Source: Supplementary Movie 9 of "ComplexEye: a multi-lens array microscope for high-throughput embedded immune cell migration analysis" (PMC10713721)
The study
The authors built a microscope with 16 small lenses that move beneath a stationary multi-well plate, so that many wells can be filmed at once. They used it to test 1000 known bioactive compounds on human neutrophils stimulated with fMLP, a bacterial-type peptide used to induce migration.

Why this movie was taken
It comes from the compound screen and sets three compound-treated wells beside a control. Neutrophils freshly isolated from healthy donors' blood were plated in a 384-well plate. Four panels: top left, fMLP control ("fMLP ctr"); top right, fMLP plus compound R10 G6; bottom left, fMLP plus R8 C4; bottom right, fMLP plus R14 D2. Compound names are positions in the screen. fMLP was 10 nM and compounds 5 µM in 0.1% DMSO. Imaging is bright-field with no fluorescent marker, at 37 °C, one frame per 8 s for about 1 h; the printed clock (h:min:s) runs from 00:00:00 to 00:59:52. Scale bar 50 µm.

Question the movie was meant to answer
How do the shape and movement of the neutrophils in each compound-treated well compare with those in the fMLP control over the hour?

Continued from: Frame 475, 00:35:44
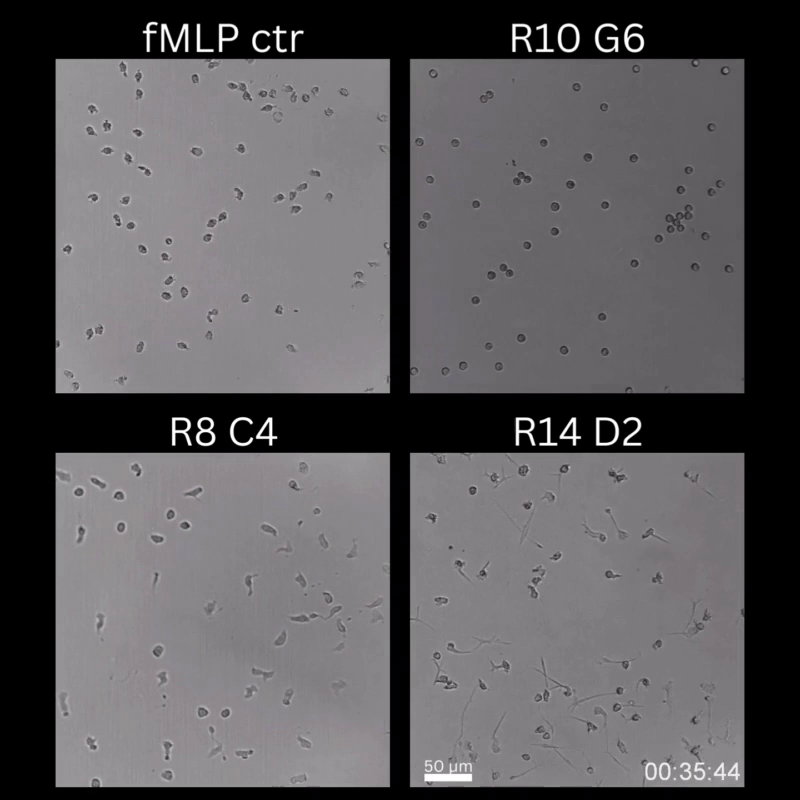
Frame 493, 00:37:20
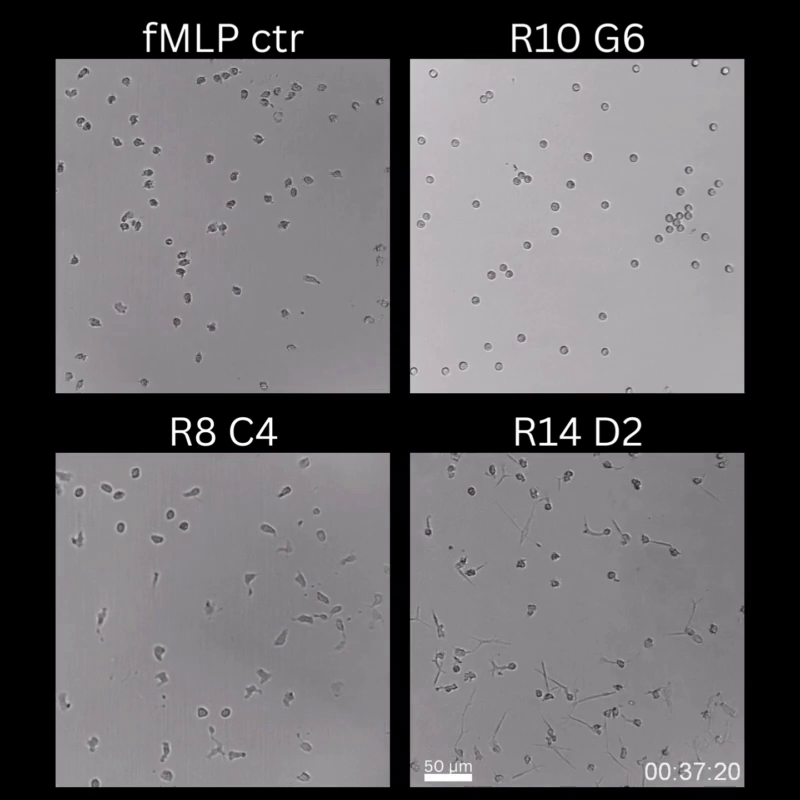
R14 D2 neutrophils keep their tails out while other cells pass and touch them. Toward the upper right, a cell holds a tail that grows from about 22 to 30 µm; a separate compact cell then approaches from below and reaches the tail's tip between 36:48 and 37:20. The resulting pair, about 35 µm apart and joined by a stout strand, is thus two cells and not one with rival fronts. The bent lower process stays rooted as its cell body shifts roughly 10 µm, and the straight pair and upper branched process barely change. Protrusion thus still outpaces rear release, with weak contractility and strong adhesion both possible.

R8 C4 cells respond unevenly. One at the upper left creeps about 10 µm and shortens beside a neighbour, while a long cell in the lower centre becomes compact with little travel. Several round neighbours stay fixed, so polarity is not sustained throughout the population.

Control cells disperse and regroup while mostly staying short, though one is now elongated; the small round body remains stationary. R10 G6 cells stay spherical and nearly immobile, their sustained block unchanged as illumination flickers.

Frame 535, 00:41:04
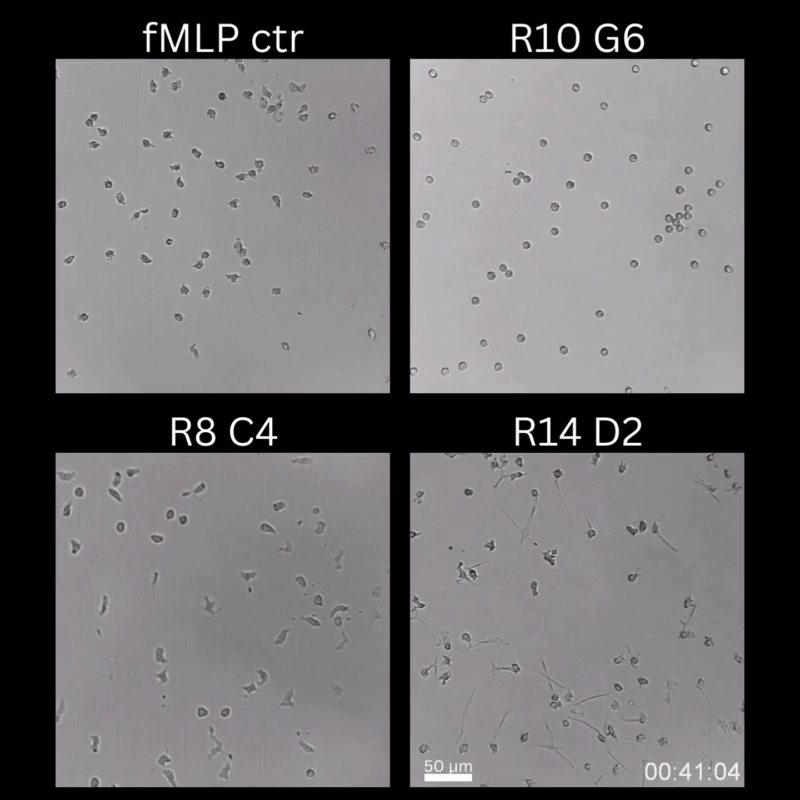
Control neutrophils meet and part within tens of seconds, showing how readily they turn over protrusion and adhesion. Several line up beside the small stationary round body at 38:32, then separate by 39:04. Elongated control outlines also resolve within the interval, so rears probably catch up quickly.

In R14 D2, anchors outlast many such cycles. The two crossing processes in the lower centre keep their far ends fixed while the bodies at their near ends swing to and fro by about 10 µm, and the straight and left branched processes persist. Toward the upper right, the compact cell that had reached another cell's tail tip leaves by 38:08. The tail itself stays out, about 30 µm long, with its tip nearly fixed as the body swings around it. Contact with another cell was therefore brief, while the attachment to the substrate was not.

R8 C4 remains slow and uneven: four round cells scarcely move, while a neighbour near the centre spreads into a multi-pointed shape in place, showing protrusion without a dominant front. R10 G6 cells stay spherical; the few that shift about 3–7 µm go mostly the same way, suggesting gentle flow acting on loosely attached cells.

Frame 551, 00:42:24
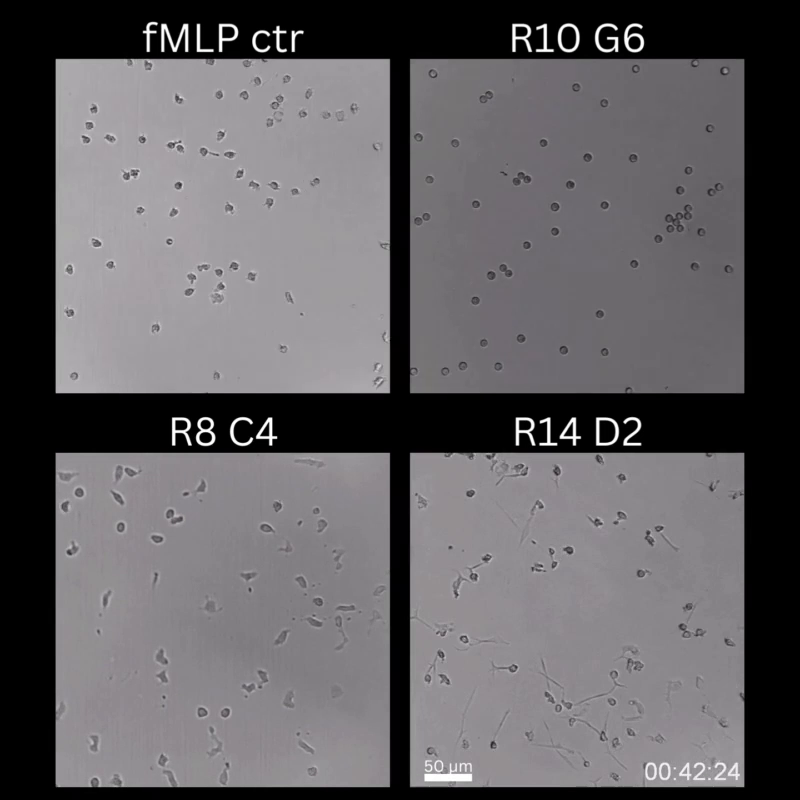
R14 D2 neutrophils combine working fronts with rears that stay stuck. A clump of compact cells above the middle of the well separates over 80 s, leaving bodies up to about 35 µm apart, while straight processes nearby and along the bottom hardly move. At the left, bodies are newly linked by short strands, either rival fronts of one cell or touching neighbours. Near the top, a body now sits about 12 µm closer to the far end of its fixed process; if it is the same cell, it reversed or was drawn back along its tether.

Controls can also trail threads: two bodies near the upper centre are briefly joined by a roughly 20–25 µm strand. What sets R14 D2 apart is therefore how long tethers last, more than whether they form.

In R8 C4, the multi-pointed cell loses its points without travelling, and a round cell deforms and creeps about 7 µm into contact with its neighbour, so not all round cells are permanently quiescent. R10 G6 cells remain spherical and unresponsive.

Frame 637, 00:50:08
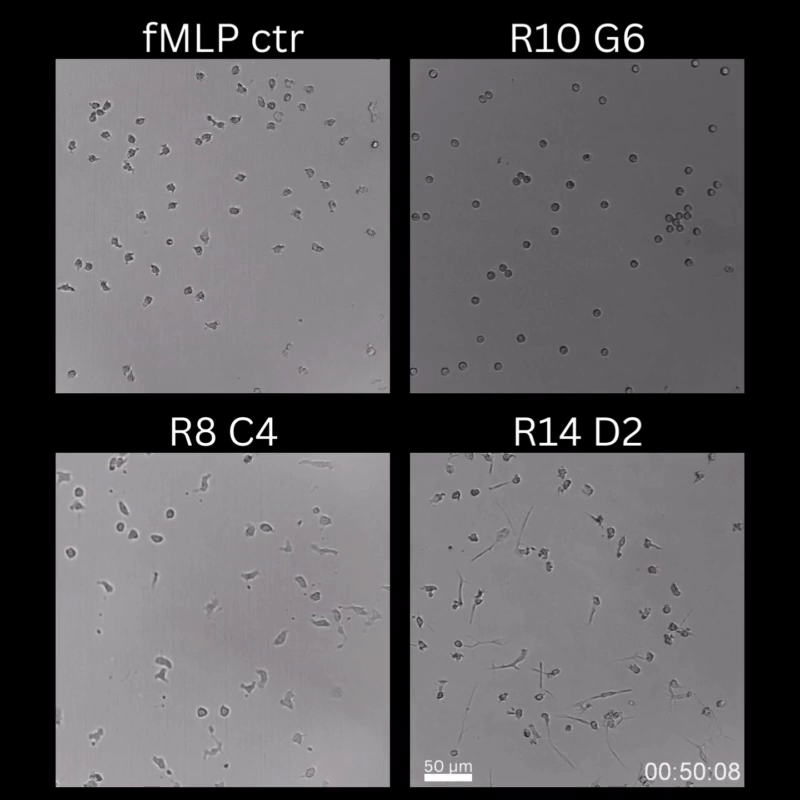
R8 C4 neutrophils retain a working crawling cycle, and a minority use it persistently. Near the upper left, the cell touching a round neighbour moves to an ovoid one, then onward toward a second round cell, covering roughly 50 µm in 7.7 min (6-7 µm/min). Another, right of the well's midline, creeps about 40 µm past an ovoid cell. Each releases its rear, while the cells it contacts stay almost fixed. Contact therefore does not rouse quiet cells, and the difference probably lies in each cell's signalling or adhesion.

In R14 D2, the left branched process and the straight lower-left one persist, while new long tails appear along the bottom. Tethers are still renewed late in the hour, as expected if protrusion outlasts rear release.

Control cells briefly gather near the upper left at 46:08, then disperse. Two R10 G6 cells change abruptly, in a way that looks more like damage than a migratory response. One at the right edge loses its crisp rim and turns faint and patchy between 45:28 and 45:36, and one in the upper part turns patchy at about 47:50. Neighbours stay sharp, so sudden membrane failure is more likely than focus, though no viability marker shows it. The other cells remain smooth and protrusion-free, with several drifting a few micrometres in a mostly shared direction.

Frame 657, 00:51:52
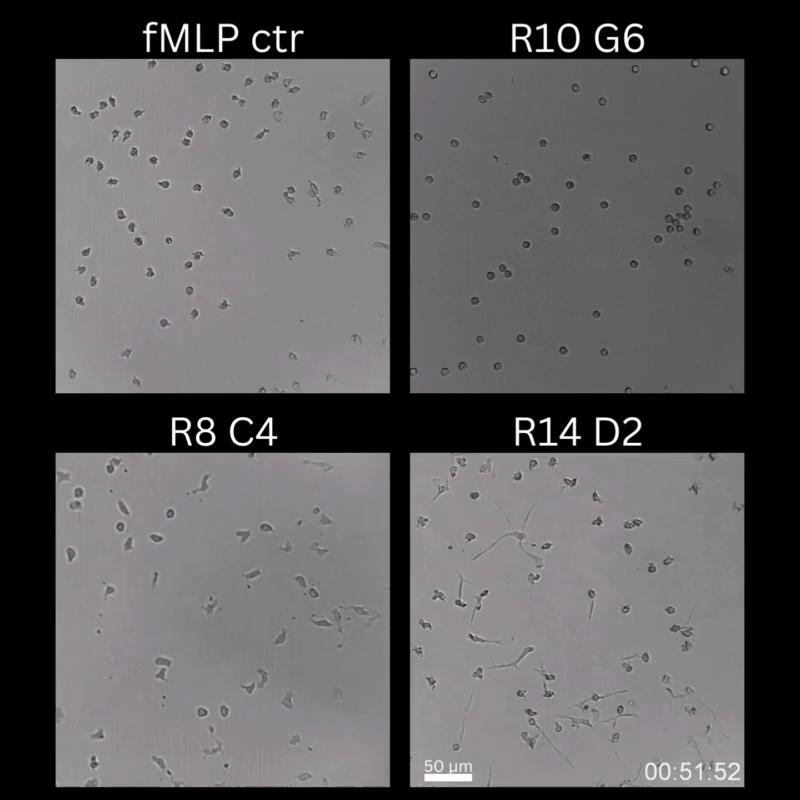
R14 D2 neutrophils can shorten some tethers, so the contractile machinery is probably not wholly disabled. Near the top, a cell with a roughly 30 µm tail draws the tail tip in toward its body, becoming a short spindle in about a minute; this looks like retraction rather than breakage. At the left, the body of the long-standing branched process stretches, then moves about 15 µm toward the branched end, reversing or being pulled along its own anchor. Elsewhere tethers still lengthen. One body in the upper part advances about 15 µm while its rear tip stays fixed, then meets the base of a straight process, giving a star of arms made of more than one cell. Locally uneven contractility or adhesion would fit this mixture.

R8 C4 cells are slower: a few shift about 10 µm or reshape, including one near the centre that becomes multi-pointed in place, while most round cells stay fixed. Control cells disperse again around the small round body. R10 G6 cells remain protrusion-free, and the faint cell at the edge is unchanged. One cell in the largest cluster loses its clear ring outline, probably another case of the same damage.

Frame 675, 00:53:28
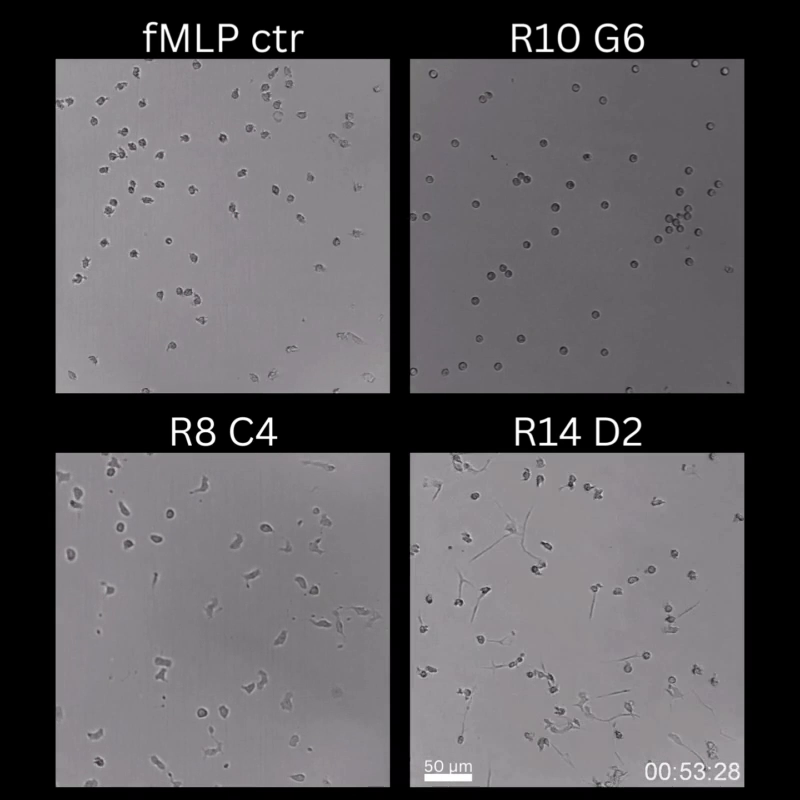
R14 D2 neutrophils resolve some tangled extensions, sharpening what their tethers are. The star near the top separates into a central cell with its straight process and a curved strand, about 70 µm long, ending at a compact cell. This supports the earlier reading that it contained more than one cell. At the left, the stretched head of the branched cell collapses within 24 s into a compact body that stays on its anchor; its neighbour also rounds up while keeping a thin forked tail. Fronts can thus withdraw quickly while distal attachments hold, which fits strong adhesion or locally uneven contractility. In the lower centre, a straight process about 35 µm long loses its obvious cell body after 52:56, so some tethers may be left behind by tearing, though a fine link could be unresolved.

In R8 C4, the multi-pointed central cell consolidates into one elongated shape with little travel. Controls again redistribute around the small round body. R10 G6 cells remain protrusion-free, but one at the lower left abruptly loses its clear ring between 53:04 and 53:20 and fades, with its neighbours unchanged; sudden loss of membrane integrity is the likeliest cause.

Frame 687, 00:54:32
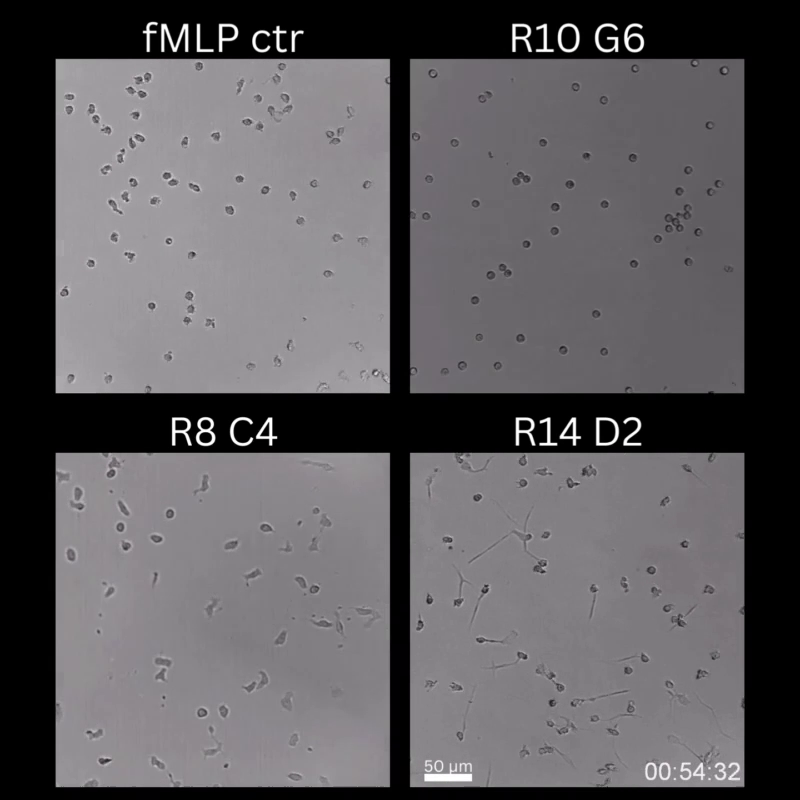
R14 D2 neutrophils keep moving between anchors, and two recent readings need revising. The straight process in the lower centre, which seemed to have lost its body, is again continuous with a compact cell at one end and reaches about 55 µm. It was therefore probably not torn off; a fine link may have persisted, though another cell could have moved onto it. Near the top, the star's central body shifts about 18 µm away from the fixed end of its straight process and onto the curved strand, so the separation was temporary. Its tether lengthens as the body advances, while the left branched anchor and several other tails barely change. Motile force is still generated, but distal attachments outlast it, leaving weak contractility and strong adhesion both possible.

R8 C4 cells mostly reshape in place; a central one becomes ovoid and shifts about 7 µm. Control cells redistribute around the small round body, staying mostly short. R10 G6 cells remain protrusion-free, and the cell that lost its ring at the lower left stays faint and does not recover.

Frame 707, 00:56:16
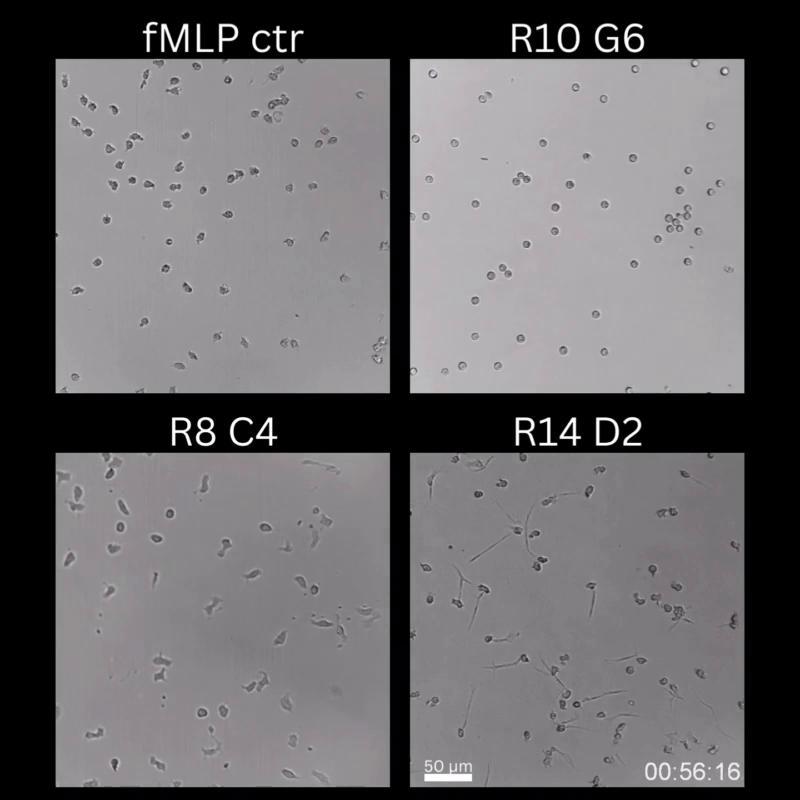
R14 D2 neutrophils still generate new tethers late in the hour, and some behave like stretched springs. At the left of centre, one body pulls about 9 µm away from its fixed tail by 55:12, then jumps back about 10 µm within 16 s and ends about 7 µm nearer the tail than it began. Tension in the tether, from active contraction or elastic recoil, can therefore win over the front for a moment. Near the top, a compact cell moves off and leaves a fixed tail, and a second, smaller cell then walks up to the tail's free end, so by 56:16 two cells are linked by a strand about 45 µm long. The star below comes apart again: its central body backs a few micrometres off the curved strand but stays on its straight process, so contact there appears reversible and the strand probably belongs to a different cell. The branched anchor and several straight processes barely change. Fronts stay active while distal attachments persist, which does not separate weak contractility from strong adhesion.

R8 C4 cells remain slow: one ovoid central cell becomes narrow-necked almost in place, and two at the left shift roughly 10–13 µm. Control cells redistribute around the small round body. R10 G6 cells stay protrusion-free; small drifts and turning debris look passive.

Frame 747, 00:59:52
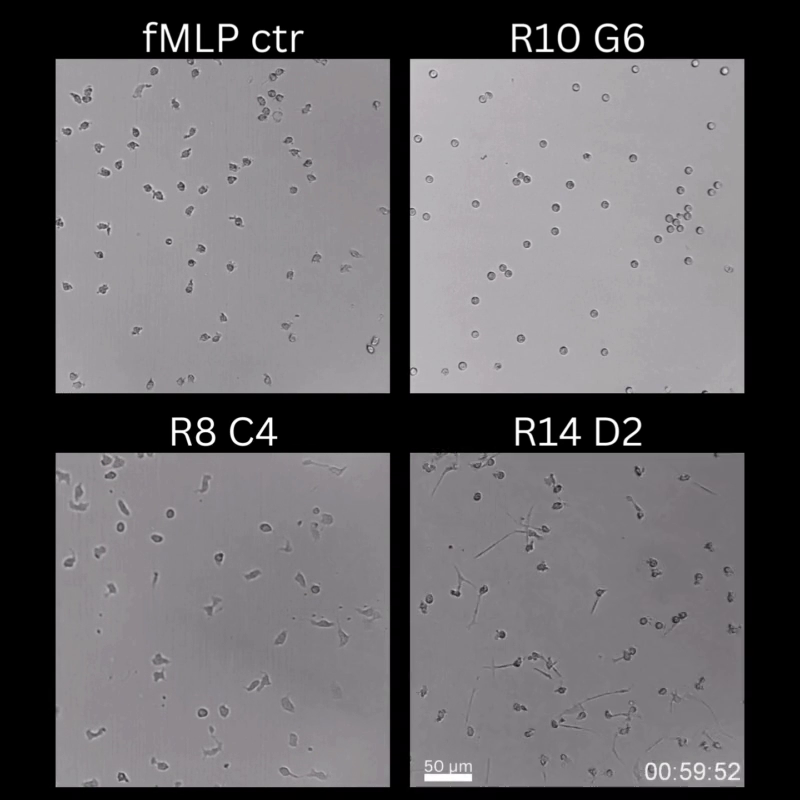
R14 D2 neutrophils finish the hour still protruding while many rears stay tethered. Right of centre, a cell body shifts about 10 µm and its straight tail pivots around its tip. The branched anchor and several other straight processes also persist. Release still happens: left of centre, a roughly 30 µm tailed cell compacts within about 90 s as its body moves toward its own tail, suggesting retraction. The strand between two cells near the top also disappears, so it was a brief link. Patchy contractility or excess adhesion could explain both outcomes.

R8 C4 cells retain slow remodelling: the narrow-necked central cell shortens and moves about 12 µm, while most neighbours barely travel. Control cells redistribute widely around the small round body. R10 G6 cells show only tiny drifts, except that another cell at the lower left abruptly shrinks to a dark spot with a faint rim at about 57:40, probably a further damaged cell. The last images of the control, R10 G6 and R8 C4 wells are held from about 57:44, 58:16 and 58:56, so their stillness after that is not arrest.

Over the hour, then, the three phenotypes suggest blocked polarisation with occasional late cell damage (R10 G6), a slowed cycle (R8 C4) and delayed rear release (R14 D2); the molecular targets remain unknown from this movie.

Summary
Human neutrophils crawl by extending an actin-rich front and then contracting and releasing the rear. In other work, fMLP receptor signalling drives this cycle; here only its mechanical results are visible. Control cells ran the cycle throughout at about 15 µm/min, redistributing between successive frames and staying mostly short. A small round body that never moved is smaller than the cells and may not be a neutrophil.

R10 G6 cells were smooth spheres from the start and never protruded; their movement was mostly a shared drift of about 10 µm over the hour. From 45:30 onward at least four, and probably five, of about 47 abruptly lost their crisp outline, which suggests membrane failure. R8 C4 cells began compact and polarised. By 00:14:40 many were elongated or flattened, and they reshaped slowly, averaging about 3 µm/min; a minority crawled persistently, one covering about 50 µm before 00:50:08, while others hardly moved.

R14 D2 cells began flattened, with long processes. Bodies kept advancing while rears stayed anchored, and some tethers persisted for many minutes. Others shortened, as near 00:51:52, so release was delayed rather than abolished. Mostly over the first half hour, many bodies became compact while still carrying long tails. Several apparent two-headed cells were one cell's tail met by a second cell.

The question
Compared with the control, R10 G6 cells do not visibly polarise or migrate, R8 C4 cells change shape but mostly travel slowly, and R14 D2 cells protrude and move while trailing persistent tethers. Frames 00:00:00, 00:29:04 and 00:59:52 show the shape differences; comparing 00:14:40 with 00:14:56, and 00:28:56 with 00:29:04, shows the fast control and slow R8 C4 cycles.

The movie answers the qualitative comparison clearly and the quantitative one only partly. Control cells are hard to match between frames, R14 D2 cells overlap, the wells are not exactly in step with the clock, three of them stop before its end, and one field per condition gives no replicate. It cannot identify targets or prove cell death. It has no well without fMLP, but the PBS well of the paper's Movie 7 also holds mostly round cells with a few that spread and crawl. R10 G6 shows none of those, so its compound may suppress more than the fMLP response.

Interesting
1. R14 D2 cells change from flattened at 00:00:00 to mostly compact bodies with thin tails, largely by 00:29:04. Contractility may partly recover, or adhesion may become confined to the tails. One body stretched its tether and sprang back within 16 s near 00:55:20, so tension is present. In other work, neutrophils that activate RhoA and myosin poorly fail to retract their rears and become elongated (PMC3808352). I am fairly sure of the change, but not its cause. Imaging phospho-myosin light chain and integrins over time, with compound washout, would test this.

2. R8 C4 cells differ strongly: some crawl tens of micrometres past neighbours that scarcely move. Receptor level, adhesion or cell age could set this. I am confident of the variation. Tracking every cell, then staining for FPR1, CD11b and maturation markers, would test it.

3. R10 G6 cells change suddenly, one by one, at about 45:30, 47:50, 53:10 and 57:40, each within about 8–16 s. Rupture of the plasma membrane is my best guess; I am confident of the change, less of the cause. A membrane-impermeant DNA dye, with annexin V and a compound-only well, would test it.

